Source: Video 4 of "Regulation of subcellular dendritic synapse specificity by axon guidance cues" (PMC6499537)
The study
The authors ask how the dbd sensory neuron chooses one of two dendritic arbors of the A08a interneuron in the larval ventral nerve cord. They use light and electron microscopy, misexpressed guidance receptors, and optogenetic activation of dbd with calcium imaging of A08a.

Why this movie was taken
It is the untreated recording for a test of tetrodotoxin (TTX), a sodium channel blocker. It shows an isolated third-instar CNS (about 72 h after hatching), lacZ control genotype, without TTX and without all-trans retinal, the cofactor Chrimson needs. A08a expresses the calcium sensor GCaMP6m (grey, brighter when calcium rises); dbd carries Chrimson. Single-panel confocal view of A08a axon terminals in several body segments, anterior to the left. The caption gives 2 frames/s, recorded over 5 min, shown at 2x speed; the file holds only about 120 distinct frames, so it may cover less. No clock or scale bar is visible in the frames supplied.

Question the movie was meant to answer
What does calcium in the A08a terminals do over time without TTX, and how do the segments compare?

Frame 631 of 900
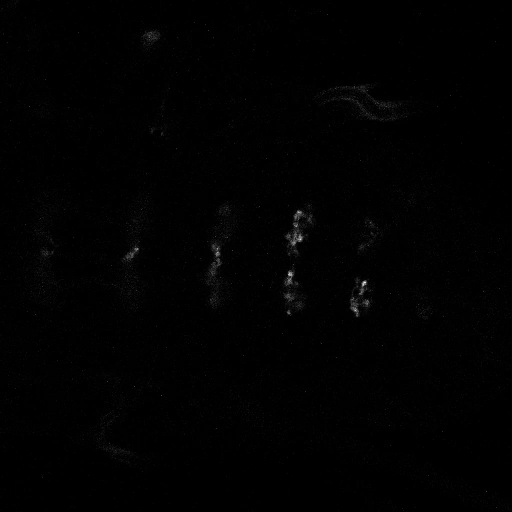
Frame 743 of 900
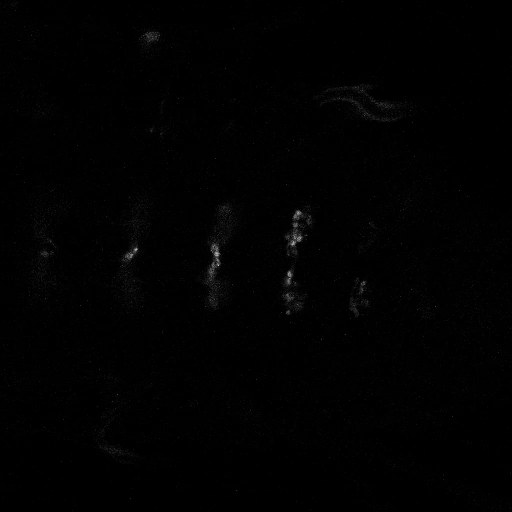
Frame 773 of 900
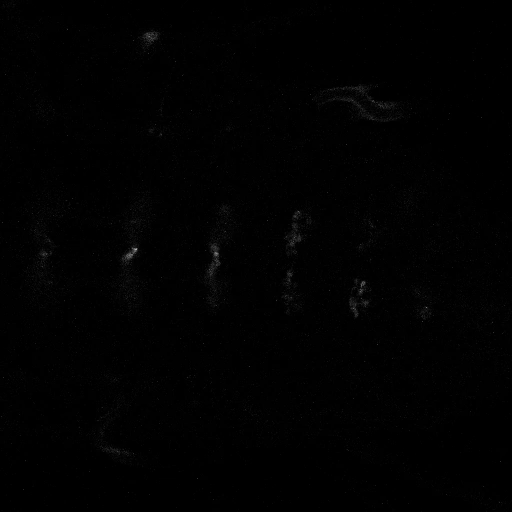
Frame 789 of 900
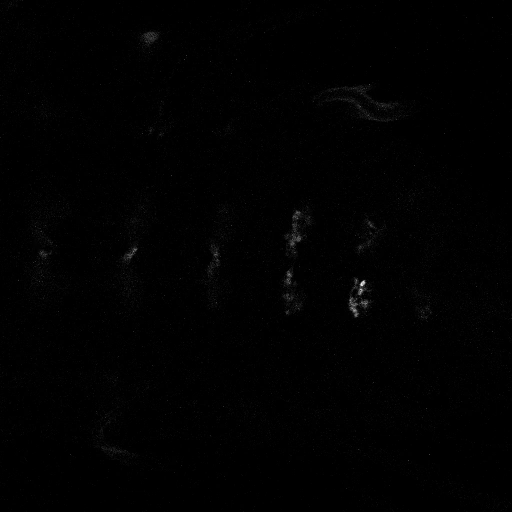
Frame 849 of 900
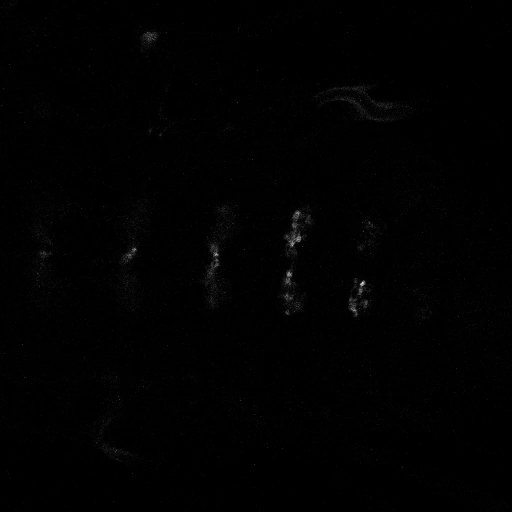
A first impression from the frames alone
Shutdown of the fifth segment comes loose from shutdown of the fourth, while restart stays tied to the fourth and third. Seen: at frame 714 the fifth is near its low while the fourth keeps a full plateau, still held at frame 743; the fourth falls by frame 765 and posterior signal returns by frame 773. In the second and third waves the fourth falls much sooner after the fifth (frames 306-332 and 536-571). In all four complete cases the sixth reappears after the fourth's main fall, as the third is about halfway down. Inference: a wave may end in two separable steps, a variable early exit of the fifth and a stereotyped mid-cord shutdown coupled to the next start. Silence in the posterior segment alone does not trigger a new wave.

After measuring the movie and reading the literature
Posterior segment's early shutdown did not restart the wave
In one isolated fly-larva nerve cord, one of four waves kept a middle segment active for about 4.5 seconds after the segment behind it went quiet, and the next wave still came only after the middle segments shut down, as in the other three.

What is missing comes first. No perturbation was possible, no other movie has usable waves (0 of 3), and there are four transitions in one animal. Cause is therefore untested, and the striking early exit happened once.

A08a neurons in this isolated nerve cord fire in waves that pass from posterior to anterior. The first reader saw the fifth visible segment shut down well before the fourth at the end of one wave, with the restart waiting for the fourth and third. The pixels bear this out. The fourth segment switched off 4.3, 3.4 and 4.6 images after the fifth in three transitions, and 10.0 in the last. During that hold both halves of the fourth segment stayed high. Drift, bleaching, saturation and repeated frames cannot explain it.

The restart did not follow the fifth segment. The sixth returned 4.95, 3.84, 5.51 and 10.36 images after the fifth went off, but 0.62, 0.40, 0.94 and 0.32 after the fourth, and always 0.53 to 0.67 before the third was half down. Without the last wave the spread for the fifth falls from 2.88 to 0.85; for the fourth it stays at 0.27. The fourth began to fall before the sixth began to rise in 4 of 4. The sixth had been low for 8 to 23 images before every restart, so posterior quiet alone did not set the timing.

Several results narrow this. The early exit is true of the fifth segment's final drop only; at higher thresholds wave 3 is later still. The fifth kept 7.6% of its range until the fourth fell, and the sixth was slightly raised during the hold, about 2.6 standard errors, so a weak failed start is possible. The lag between the starts of the fourth's fall and the sixth's rise varied from 1.2 to 2.9 images.

I infer that middle-segment shutdown and restart belong to one network event. A start hidden behind the visible segments, with inhibition running ahead, or a common driver, would look the same.

The paper reports only rhythm and its loss in TTX. Figure 7A probably plots the third segment of this recording, though its peaks decline more, with no comparison of segments. The nearest known work shows that aborted waves reset the rhythm and models a wave detector. What is left as new is small: off-times of identified segments set against the next onset, in four transitions. Many waves in several animals, then silencing the fourth segment during a hold, would decide it.

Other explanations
1. The next wave's start silences s4, s3 and s2 ahead of it (about 0.35).
For: fixed lags; GDL inhibitory interneurons fire ahead of the motor wave (PMC4829418); the most posterior segments burst together before a forward wave (PMC10409504).
Against: s4 falls before visible s6 rises, 4 of 4, by 1.2 to 2.9 i. Segments behind s6 are not visible, so an unseen earlier start is not excluded.

2. A common driver sets both, and a variable waiting time is inserted between waves (about 0.3). For: inter-wave time is the main variable in crawling (PMC10409504). No measurement here separates it.

3. The wave-4 hold is another pattern: an anterior burst or an aborted posterior start (about 0.2). For: s1 to s3 rise together at frames 683 to 699; s6 is raised about 2.6 SE in the hold; aborted posterior bursts are common in this preparation (PMC12088524). Against: no clear s5 response, s4 bilaterally symmetric.

4. Chance: one wave out of four read as structure (about 0.3 that the loose s5 has no special meaning). These rivals overlap and do not sum to one.

5. Imaging artefact (below 0.03): neighbours hold while s5 falls; controls flat.

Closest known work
Nearest: PMC12088524 (opened). Isolated larval cord; aborted forward waves (31 sequences) advance the next wave, and a model with wave detectors makes the next start depend on how far the previous wave got. Same: next start depends on progress of the previous wave. Differs: deletions and a model, not a stalled but completed wave in an identified interneuron. Left as new: in one recording, the measured off-times of individual segments against next onset, including one early posterior exit.

PMC4637366 (opened): fictive waves overlap; onset, peak and offset phases are plotted. Differs: no cycle-by-cycle offset-to-onset test in the passages read.

PMC10409504 (opened): the interval between waves is the variable part. Differs: other neurons.

PMC4559423 (opened): R26F05 neurons, same enhancer fragment, late in the wave. Differs: peak times in the passages read.

PMC4829418 (opened): inhibition ahead of the motor wave; supports rival 1.

PMC3616270 (opened): model in which a new wave waits until drive overcomes inhibition left by the last.

PMC8134441 (opened): relaxation circuit, backward waves. PMC9728994 (opened): A08a, no wave timing in the passages read.

All were read in passages, not in full.

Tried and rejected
Copied frames, drift, bleaching, saturation: rejected. Noise as cause of the long lag: rejected (excess 5 to 6 i, error 0.2 to 0.4 i). Hemisegment asymmetry of s4: none. s5-off at 40 to 50%: goes against the outlier because s5 decays slowly in waves 3 and 4; claim narrowed to the final drop. Wave 4 removed: s5 lag SD falls from 2.88 to 0.85, s4 and s3 unchanged. Failed start in s6: about 2.6 SE, neither claimed nor dismissed. Replication in Videos 2, 3 and 5: no usable waves. A check returned nothing, rerun as a check.

